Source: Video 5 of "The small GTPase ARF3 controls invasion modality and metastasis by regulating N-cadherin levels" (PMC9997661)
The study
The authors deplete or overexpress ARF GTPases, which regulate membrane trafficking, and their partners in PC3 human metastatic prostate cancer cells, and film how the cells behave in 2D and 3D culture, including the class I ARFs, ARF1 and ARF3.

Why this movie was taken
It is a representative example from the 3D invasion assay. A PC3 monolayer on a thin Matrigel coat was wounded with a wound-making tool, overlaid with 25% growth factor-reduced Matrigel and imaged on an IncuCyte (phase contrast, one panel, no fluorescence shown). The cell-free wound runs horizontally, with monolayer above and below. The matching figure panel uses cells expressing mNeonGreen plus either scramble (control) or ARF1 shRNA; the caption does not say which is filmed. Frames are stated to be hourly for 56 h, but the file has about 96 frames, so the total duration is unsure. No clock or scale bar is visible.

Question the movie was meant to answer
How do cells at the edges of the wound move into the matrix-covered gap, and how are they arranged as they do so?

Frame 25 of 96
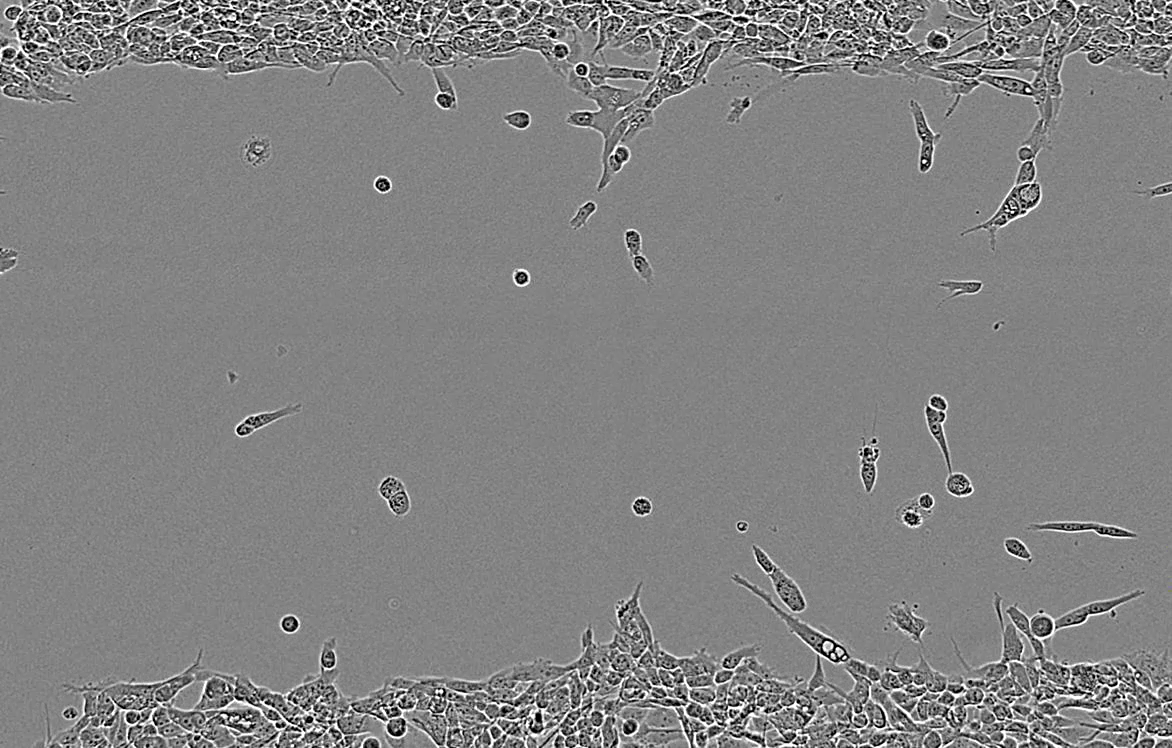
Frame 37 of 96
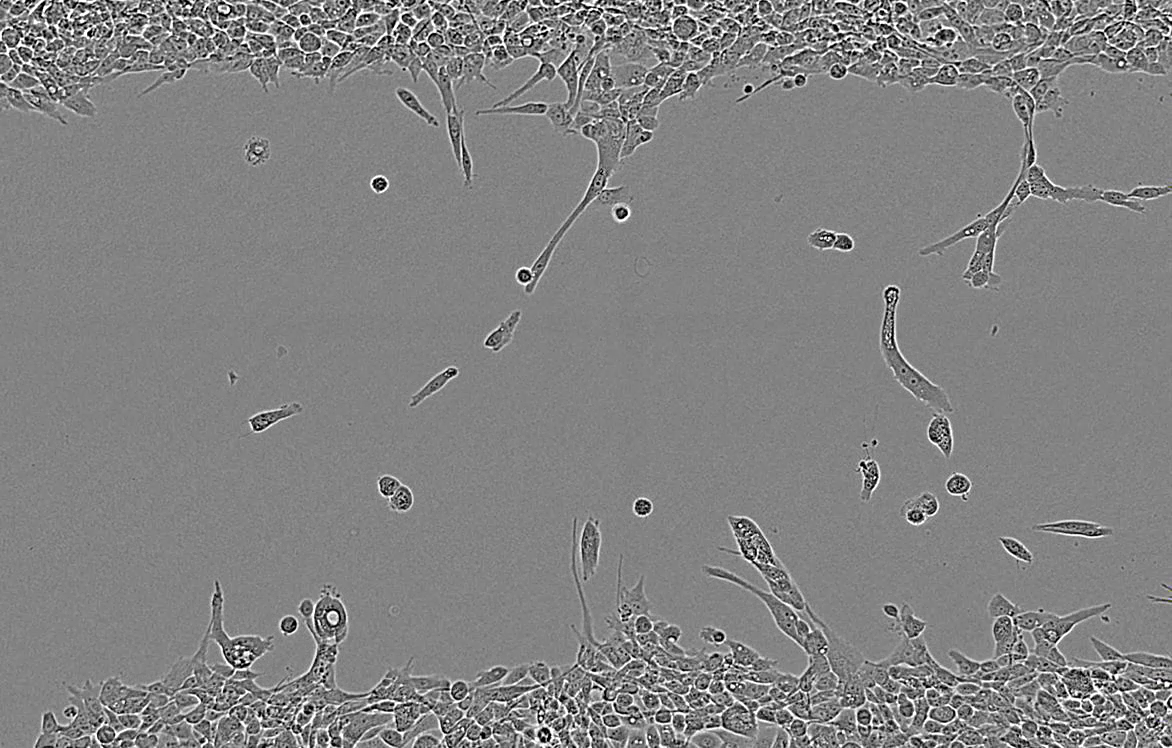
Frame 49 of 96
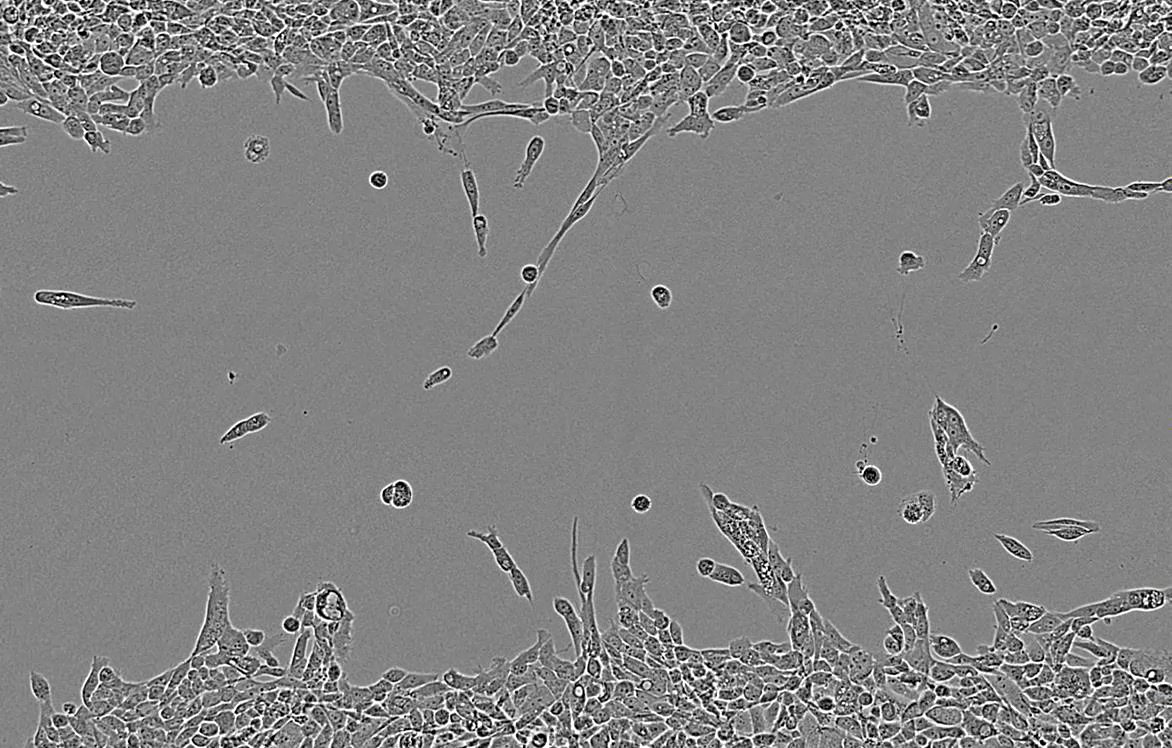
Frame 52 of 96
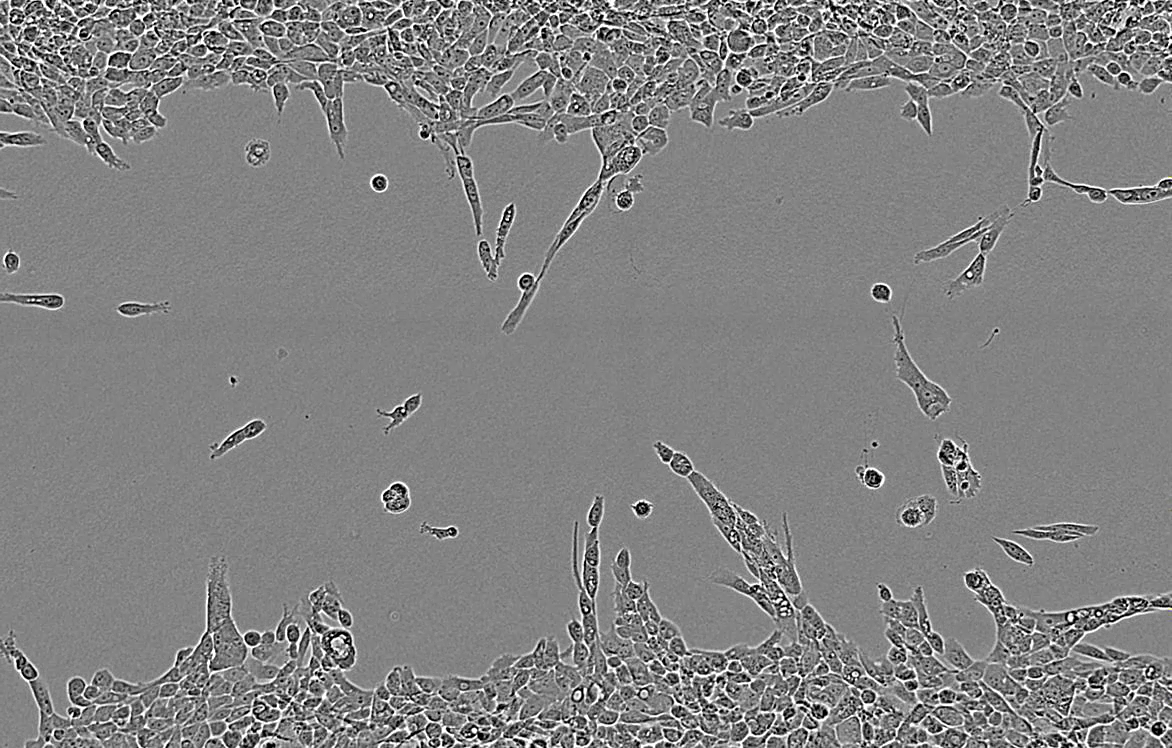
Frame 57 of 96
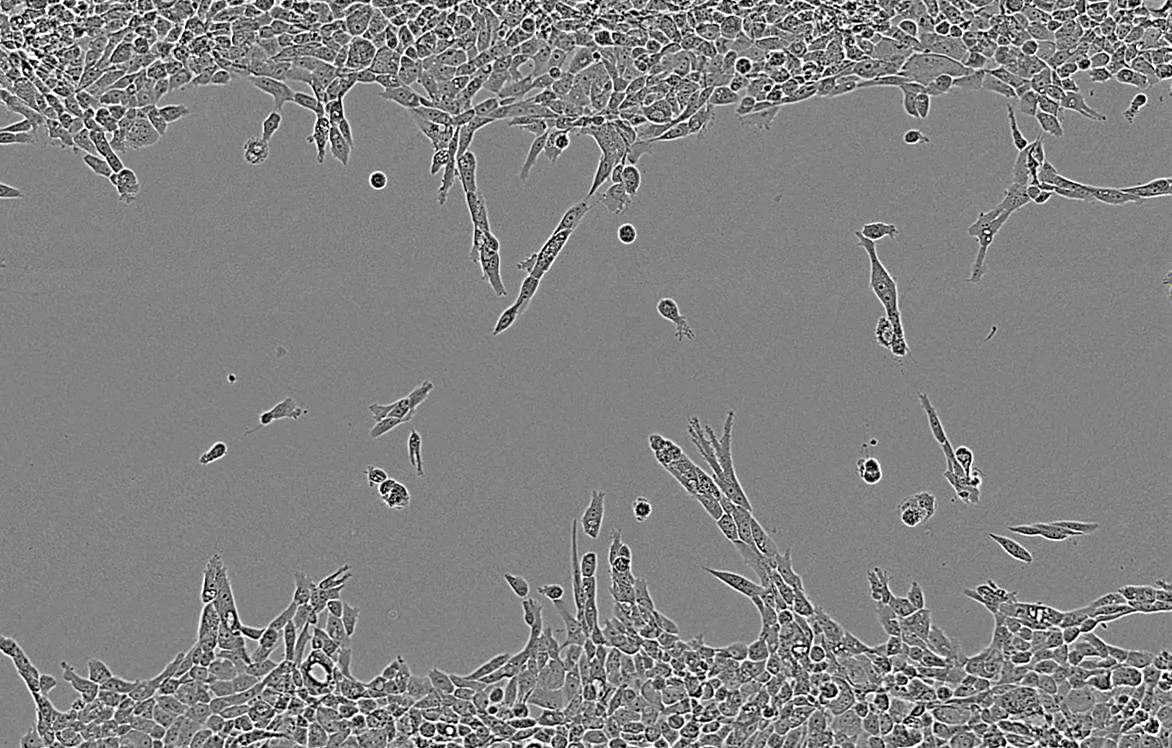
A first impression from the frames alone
A late file from the margin extends along the line of a stray file that left about 70 frames earlier. Seen: in frames 14-22 stray cells form a straight file at right angles to the margin, then move off, leaving one debris-flanked round cell. At frames 92-93 cells fed from the lower margin pass that stray and line up as a straight file on nearly the same path, well beyond the stalk's usual reach. By frame 96 they have pulled back. Known: cells can leave proteolytic tracks, aligned fibres or adhesive residue in gels. Inference: the matrix may keep a usable track for most of the movie. The earlier notes describe path reuse only over much shorter gaps. The line also points straight out from the margin, so coincidence is possible.

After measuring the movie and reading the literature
Late cell file retraces a faint old trail
In one place in one movie, cancer cells crossing a gel-covered gap lined up on almost the same slightly bent path used by other cells about 70 frames (probably about 70 hours) earlier; faint lines marked part of that path in between, but whether they guided the later cells was not tested.

When invading cancer cells abandon a path in gel, does it remain usable? This movie gives one well-defined case (1 late file on 1 early path), and no test of cause.

Early on, a small clump of stray cells stretches into a straight file at right angles to the wound margin (frames 9-16), then breaks up by about frame 22. Some cells leave; at least one stays, rounds up and is surrounded by fixed specks. So the file did not leave entirely.

From frame 69 a stalk from the lower margin reaches that round cell, loses it and regains it. A chain builds, and at frames 90-93 cells push well beyond it before falling back by frame 96. Late and early centrelines differ by a median of 2.8 pixels and at most 6.9, in a file 12-15 pixels wide, and share a slight bend. None of 526 displaced or mirrored copies of the early curve matches late cells as well; but these copies overlap, tilt was not varied, and the case was chosen for looking aligned.

Part of the path stayed visible. A faint line above the round cell is absent before the first file and darker than all 200 empty-gel controls in six of seven later windows; in the seventh at least one control is darker. Averaging resolves two parallel traces near the former edges of the file. They resemble retraction fibres or groove edges; phase contrast cannot say which.

Guidance is untested. The remnant cell is a serious rival: the stalk contacts it, and it alone can account for the lower half, where no residue is detectable although the stalk retraced the path there too. It does not predict the continued course and bend beyond it. Long-delay reuse is not shown to be general: near cells, ground vacated over 25 frames earlier is re-entered no more than virgin ground (ratio 0.90, CI 0.65-1.47), despite strong short-term return. Faint lines elsewhere in the movie were not informative, since lines on never-visited ground gave a similar excess. Neither of two other wound movies gave a clear long-gap case. A protease-made channel is possible but unsupported.

The paper's matching figure (3D), Fig 4 and the text passages read do not discuss trails; other invasion panels were not opened. Hourly imaging for 4-6 days makes the gap probably about 70 hours. The kind is known: breast cancer cells follow their own vesicle-rich trails, cancer cells follow fibroblast tracks stable for days, and epithelial cells follow their footprints. What remains new is one suggestive instance of a collective chain in Matrigel after a long gap. Deciding it needs membrane and matrix labels, and removal of the remnant cell.

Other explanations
1. The stray cell alone is the guide (about 30%). For: the stalk repeatedly contacts it (frames 71-74, 77-90); it sits on the early line because it is the remnant; it explains the lower half, where no residue is seen. Against: it does not predict the course beyond it or the shared bend.
2. Coincidence of outgrowths perpendicular to the margin (about 12%). For: one case, picked after viewing; many outgrowths point this way. Against: 0 of 526 placements match as well, with the limits stated there.
3. A fixed substrate feature older than both files (about 5%). Against: no line in frames 1-5 on clear ground, and a line after the first passage. An optically invisible feature is not excluded.
4. Imaging artefact: rejected (under 3%). Specks steady to <0.5 px after registration, no repeated frames, shading bands lie elsewhere.
5. The leading late cell is the original stray re-elongating on its own trail: not excluded, as single frames do not identify the leader. The round cell at y~490 persists through frames 90-94, which argues weakly against it. It would still be path reuse, but by the trail's own maker.

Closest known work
Nearest: PMC9091308 (opened by passages). MCF10CA breast cancer cells leave hyaluronan-coated, vesicle-rich trails of protrusions, up to several hundred micrometres, that follower cells use; removing hyaluronan reduces this. Same: cancer cells follow trails made by their own kind. What is left as new here: one collective chain in Matrigel overlay, in PC3 cells, on a lane last used about 70 frames earlier, without a test of cause.
PMC10431708 (opened by passages): fibroblasts leave membranous tracks from retraction fibres, stable for days, that MDA-MB-231 cells migrate along; also imaged in 3D collagen. So day-scale persistence of such lines is already known. Differs: fibroblast-made, mainly on glass.
PMC8257581 (opened by passages): MDCK cells leave long-lived footprints, with deposited fibronectin and laminin, that steer later motion. Differs: epithelial cells on micropatterns, no gel.
Abstract or title only, not opened: PMC10980809, PMC5660204, PMC3275555, PMC11473597.

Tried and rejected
Movie-wide pixel hazard test: strong reuse at short ages in V5 and V4 and weaker in V3; none beyond 25 frames near cells in V5. Confounded by wobbling cells and the advancing front, so it neither proves nor fully excludes long-delay reuse.
First ridge detector found 0 lines in V5, including the visible one, and was discarded.
Second ridge detector found lines in the target area (y 433-439, near the specks) and gave 80% versus 54% reoccupation for lines on vacated ground in V5 (29 sites, one of them this case). But lines on never-visited ground gave a similar excess (67% versus 44%, 56 sites), and lines lay much closer to cells than their controls (4 versus 23 px), so it is not evidence for trails. At 4 of the 29 sites neither the line nor its controls was ever reoccupied, so a visible line is often not reused. In V4, 94% versus 64% (9 sites, p = 0.04), never-visited 66% versus 66%; suggestive only, with no positive control in that movie.
Residue below the stray: looked for, not found. One script returned nothing and one crashed; both were rewritten.

